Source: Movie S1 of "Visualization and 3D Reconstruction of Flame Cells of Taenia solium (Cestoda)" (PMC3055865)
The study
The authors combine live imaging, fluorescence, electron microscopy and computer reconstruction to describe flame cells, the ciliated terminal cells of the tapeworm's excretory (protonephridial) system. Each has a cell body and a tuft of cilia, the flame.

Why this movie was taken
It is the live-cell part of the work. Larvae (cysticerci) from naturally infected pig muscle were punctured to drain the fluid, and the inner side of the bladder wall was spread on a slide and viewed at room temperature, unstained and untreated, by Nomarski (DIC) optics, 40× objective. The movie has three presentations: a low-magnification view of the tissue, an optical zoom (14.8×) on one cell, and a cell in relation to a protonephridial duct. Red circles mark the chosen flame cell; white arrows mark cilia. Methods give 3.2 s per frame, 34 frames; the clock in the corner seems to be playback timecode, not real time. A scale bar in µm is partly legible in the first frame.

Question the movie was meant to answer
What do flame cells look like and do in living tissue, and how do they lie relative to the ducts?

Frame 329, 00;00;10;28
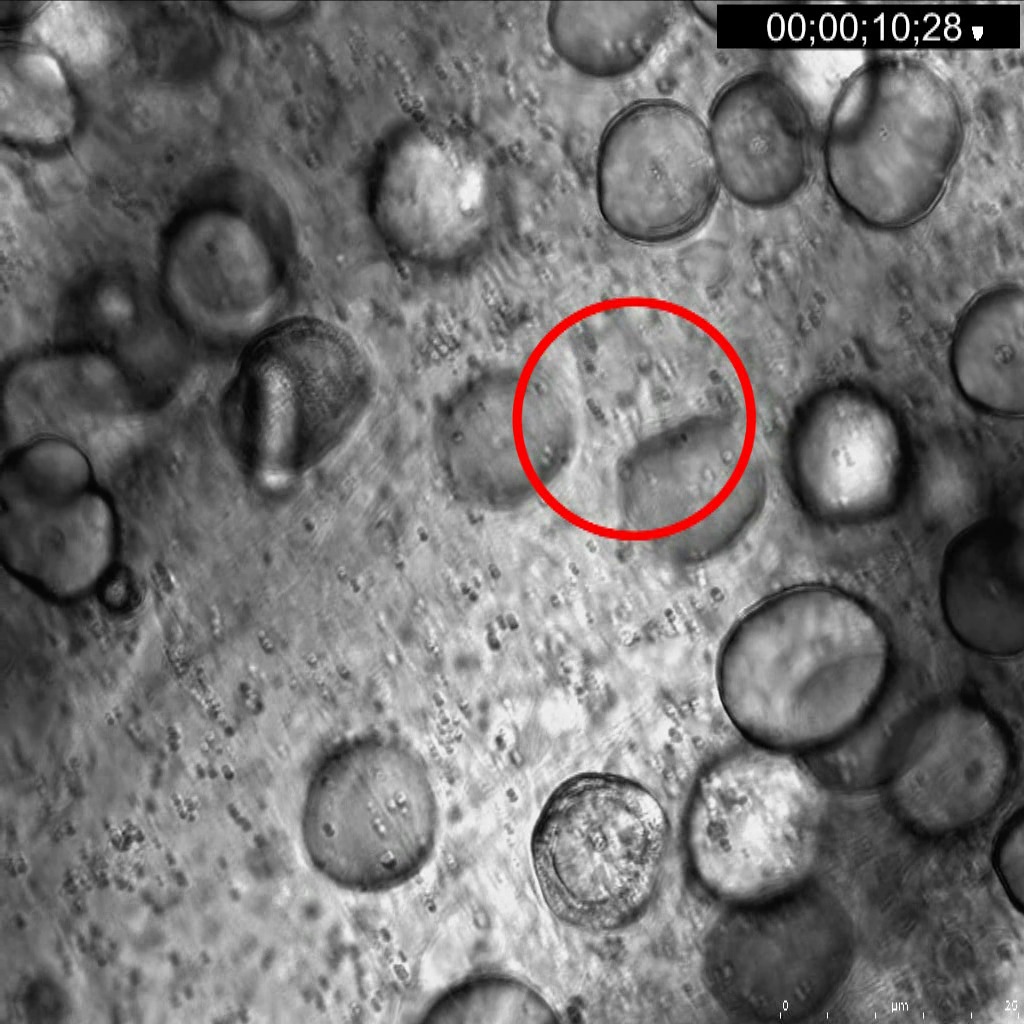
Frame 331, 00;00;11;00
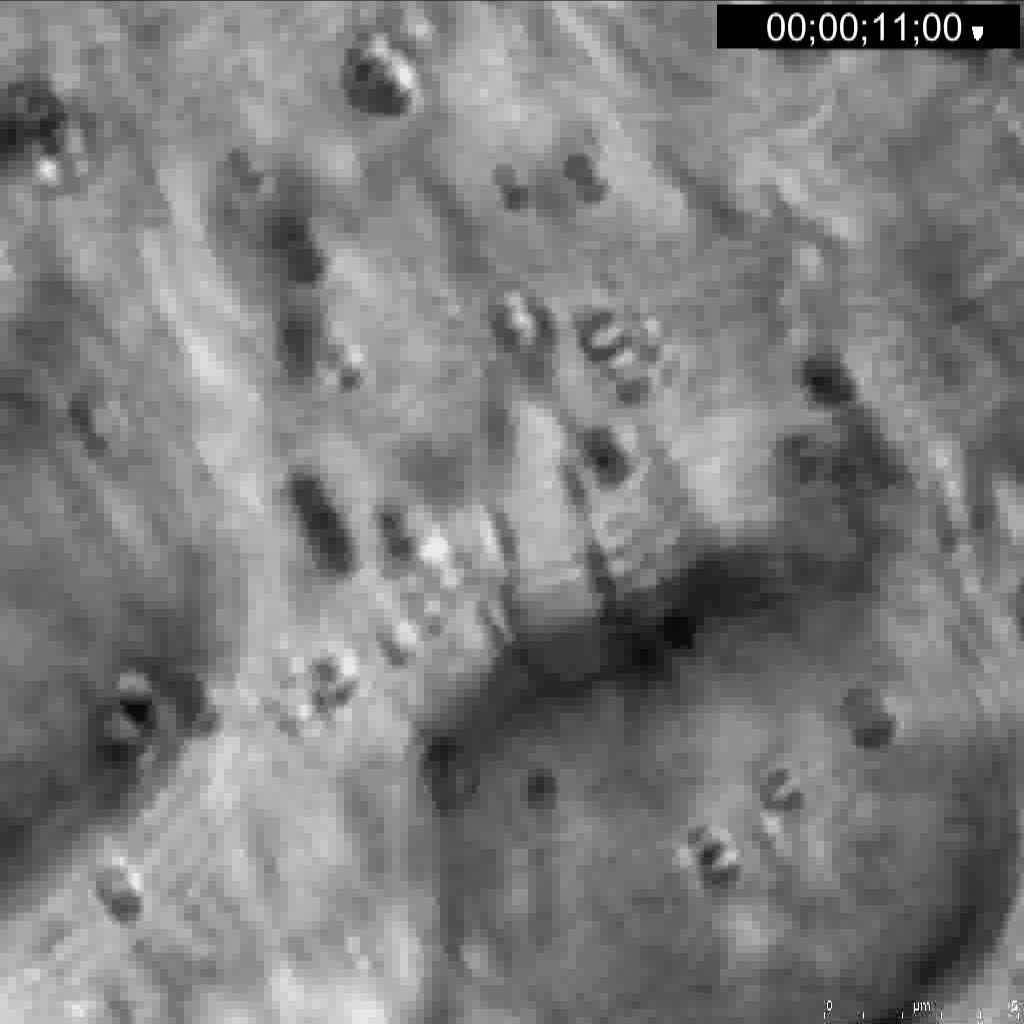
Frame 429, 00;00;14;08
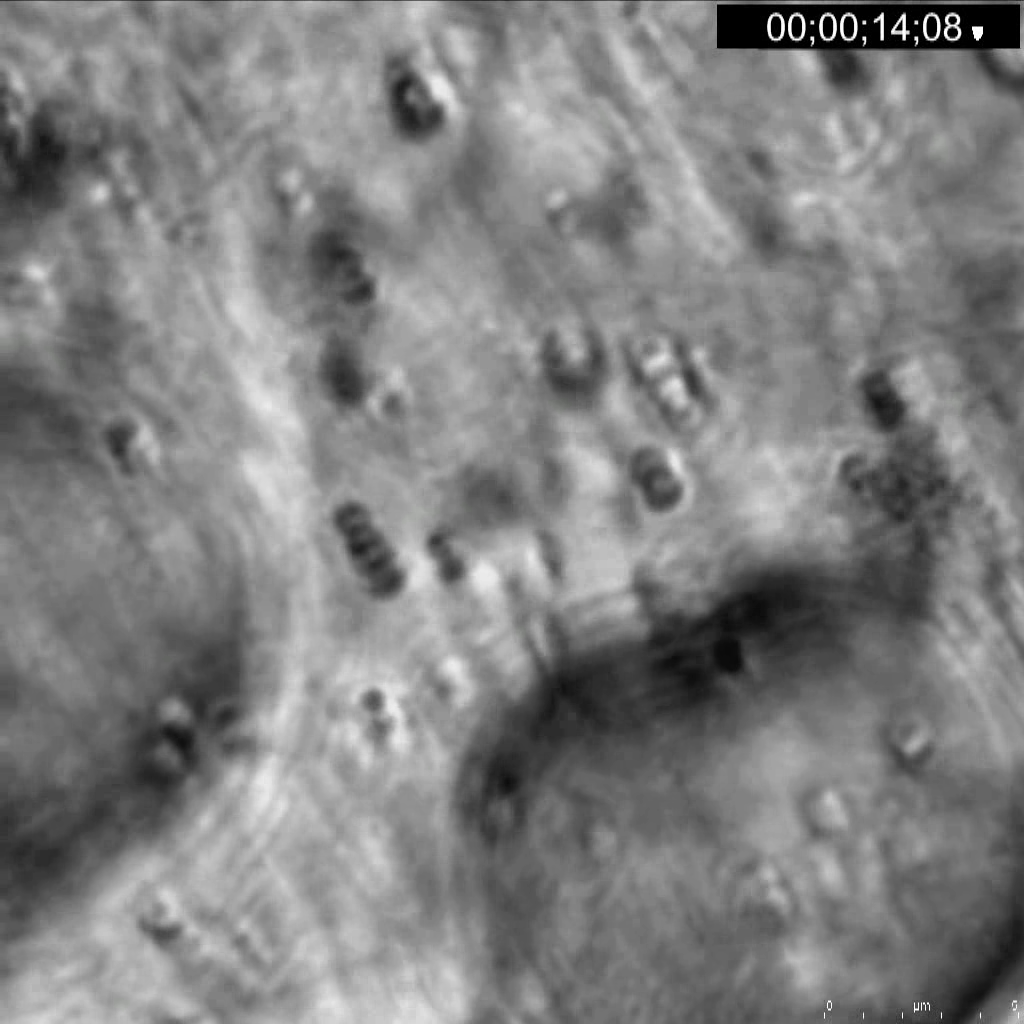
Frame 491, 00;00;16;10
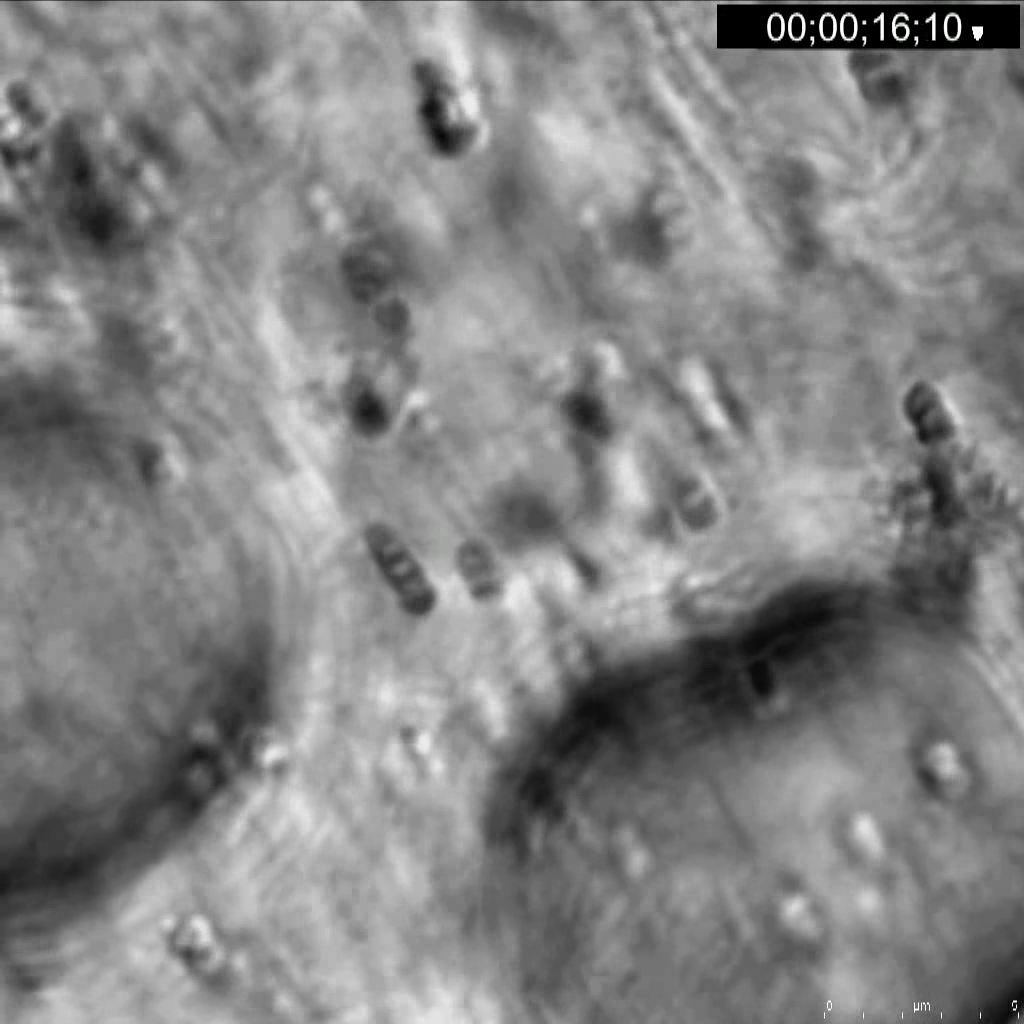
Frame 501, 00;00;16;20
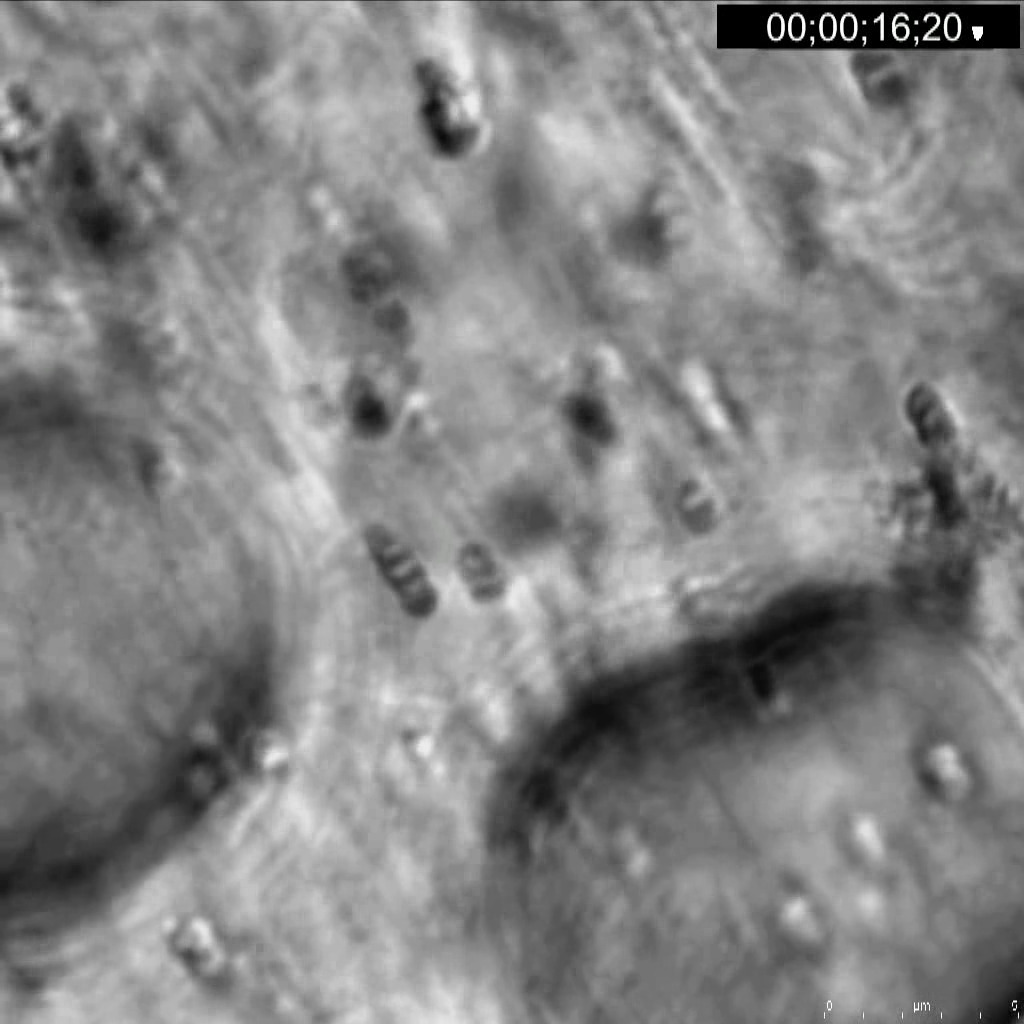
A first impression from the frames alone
The tuft's kinks may record beat timing rather than wave shape. Seen: the flanks are broken into kinks and short dark segments, recurring about every 2.5 µm by my earlier estimate, while neighbours stay smooth. The 3.2 s frame time and the 'optical zoom' wording suggest a laser-scanned transmitted image, though this is an inference. Established: if a beating object is scanned line by line, successive strokes are written as lateral kinks along the slow scan axis. The movie may therefore hold beat-frequency information that my notes said could not be read. The test is built in: if zoom was done by scanning and line time was unchanged, kinks caused by timing should become more closely spaced in micrometres, whereas true bends keep their spacing.

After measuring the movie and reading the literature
Flame-cell kinks change spacing with scan zoom
In the one tapeworm flame cell filmed at two zooms, the kinks along its beating tuft lie about 2.2-2.7 µm apart in the close view but about 3.6-4.6 µm apart in the wide view, so they are probably not a plain snapshot of the wave, although whether line-by-line scanning is the cause has not been tested.

Flame cells drive fluid into the tapeworm's excretory ducts with a beating tuft of cilia. The source passages state neither beat frequency nor bend shape. The first reader proposed that kinks on the zoomed tuft are beat timing written by a slow scanner, and that two magnifications could test this.

What cannot be tested comes first. There is one cell and one recording at each zoom. Line time is not reported, no high-speed view exists, and successive frames do not reveal beat phase. The cause therefore stays an inference.

The kinks are real: flanks move about four times as much as control tissue, both the same way in a given row, as in lateral bending. The microscope was a laser scanner, the scale bars are re-drawn rather than enlarged, and no tested pair of frames matches as a copy would.

The spacing differs between recordings: 2.2-2.7 µm in the zoom and 3.6-4.6 µm in the first presentation. Frame by frame, the shorter spacing fits better in 18/18 and 32/32 zoom frames on the two flanks, but in 0/31 and 5/31 low frames. Shrinking zoom frames to low sampling leaves 18/18 and 32/32, so poor resolution is not the reason. The ratio, 1.3-1.8, lies between fixed bends (1) and pure timing with unchanged line time (about 4).

A travelling bend sampled row by row explains an intermediate change. It would imply a 5-6 µm wave near 1.9 Hz, or a 2.1-2.4 µm wave near 7 Hz, if lines took 3.1 ms. Two equations fix two unknowns, so nothing is left to check the model, and a later paper repeats the same frame time for a different microscope.

Some measurements go against a simple version. Spacing shortens through the zoom recording (rho 0.82 and 0.51), and is longer in the upper tuft, where the two zooms separate less cleanly. The smallest subset difference is 1.3-fold. A real change in beating or focus, or an altered line time, could also explain the shift. A second flame in the third presentation has no scale and an ill-defined period.

Scan distortion of moving objects is known; the nearest biological paper, on T. crassiceps, gives no frequency in the passages read. What is left is modest: in this movie the kinks should not be read as instantaneous wave shape, and the original file's line time or a line scan would settle whether a beat frequency can be recovered.

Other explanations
1. Real change in beat frequency, waveform or focal plane between or during the recordings, with scan timing unimportant: about 0.28. For: zoom k rises within the recording and spacing varies along the tuft. Against: within the low series k tends slightly the other way (rho -0.26, -0.28, not significant), so a jump at the switch is needed; early frames with overlapping focus still differ (14/14 vs 3/15).
2. Pure timing with line time or format about 2.5-fold different between series (34-43 vs 86-105 lines): about 0.14. Not excluded; only one frame time is reported.
3. Bends of one fixed spacing: about 0.05. Shrunken zoom frames show the short spacing would be seen at low magnification.
4. DIC, compression or registration artefact: about 0.03. Control tissue moves about a quarter as much.
The reader's strict reading (timing alone, unchanged line time, fourfold change) is rejected.

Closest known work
PMC4468188 (opened by passages): nearest biologically. Same preparation in Taenia crassiceps, video at a stated 3.2 s/frame on an Olympus FV1000; claims hormone-altered beating; no frequency or scan timing in the passages read.
PMC13289718 (opened by passages): nearest in principle. Point scanning distorts moving scenes because rows are captured in sequence; not cilia and, in the passages read, no separation of wavelength from frequency using two zooms.
PMC3055865 (source, opened by passages and figures): same movie, qualitative flickering only.
PMC7472586 (keyword check only): protonephridial ultrastructure, no match for beat or frequency.
PMC9178357 (abstract only): frame-rate needs for ciliary beat frequency by high-speed video.
Left as new: the measured change of kink spacing with zoom in this one flame, and the conditional frequency/wavelength pair. Ten searches returned no measured cestode flame beat frequency; they cover open titles and abstracts only.

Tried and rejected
Unmasked rigid matching of zoom to low series: meaningless, r below 0.42; replaced by masked affine registration. Row/column noise for the fast axis: columns noisier, uninformative. Frame-to-frame phase: no lag-1 correlation. Third presentation: period poorly defined and no scale. Mann-Whitney p values on frames were computed but are not used, because frames come from one cell. Two script failures were rerun (18 as 20; the end of 37 as 39).

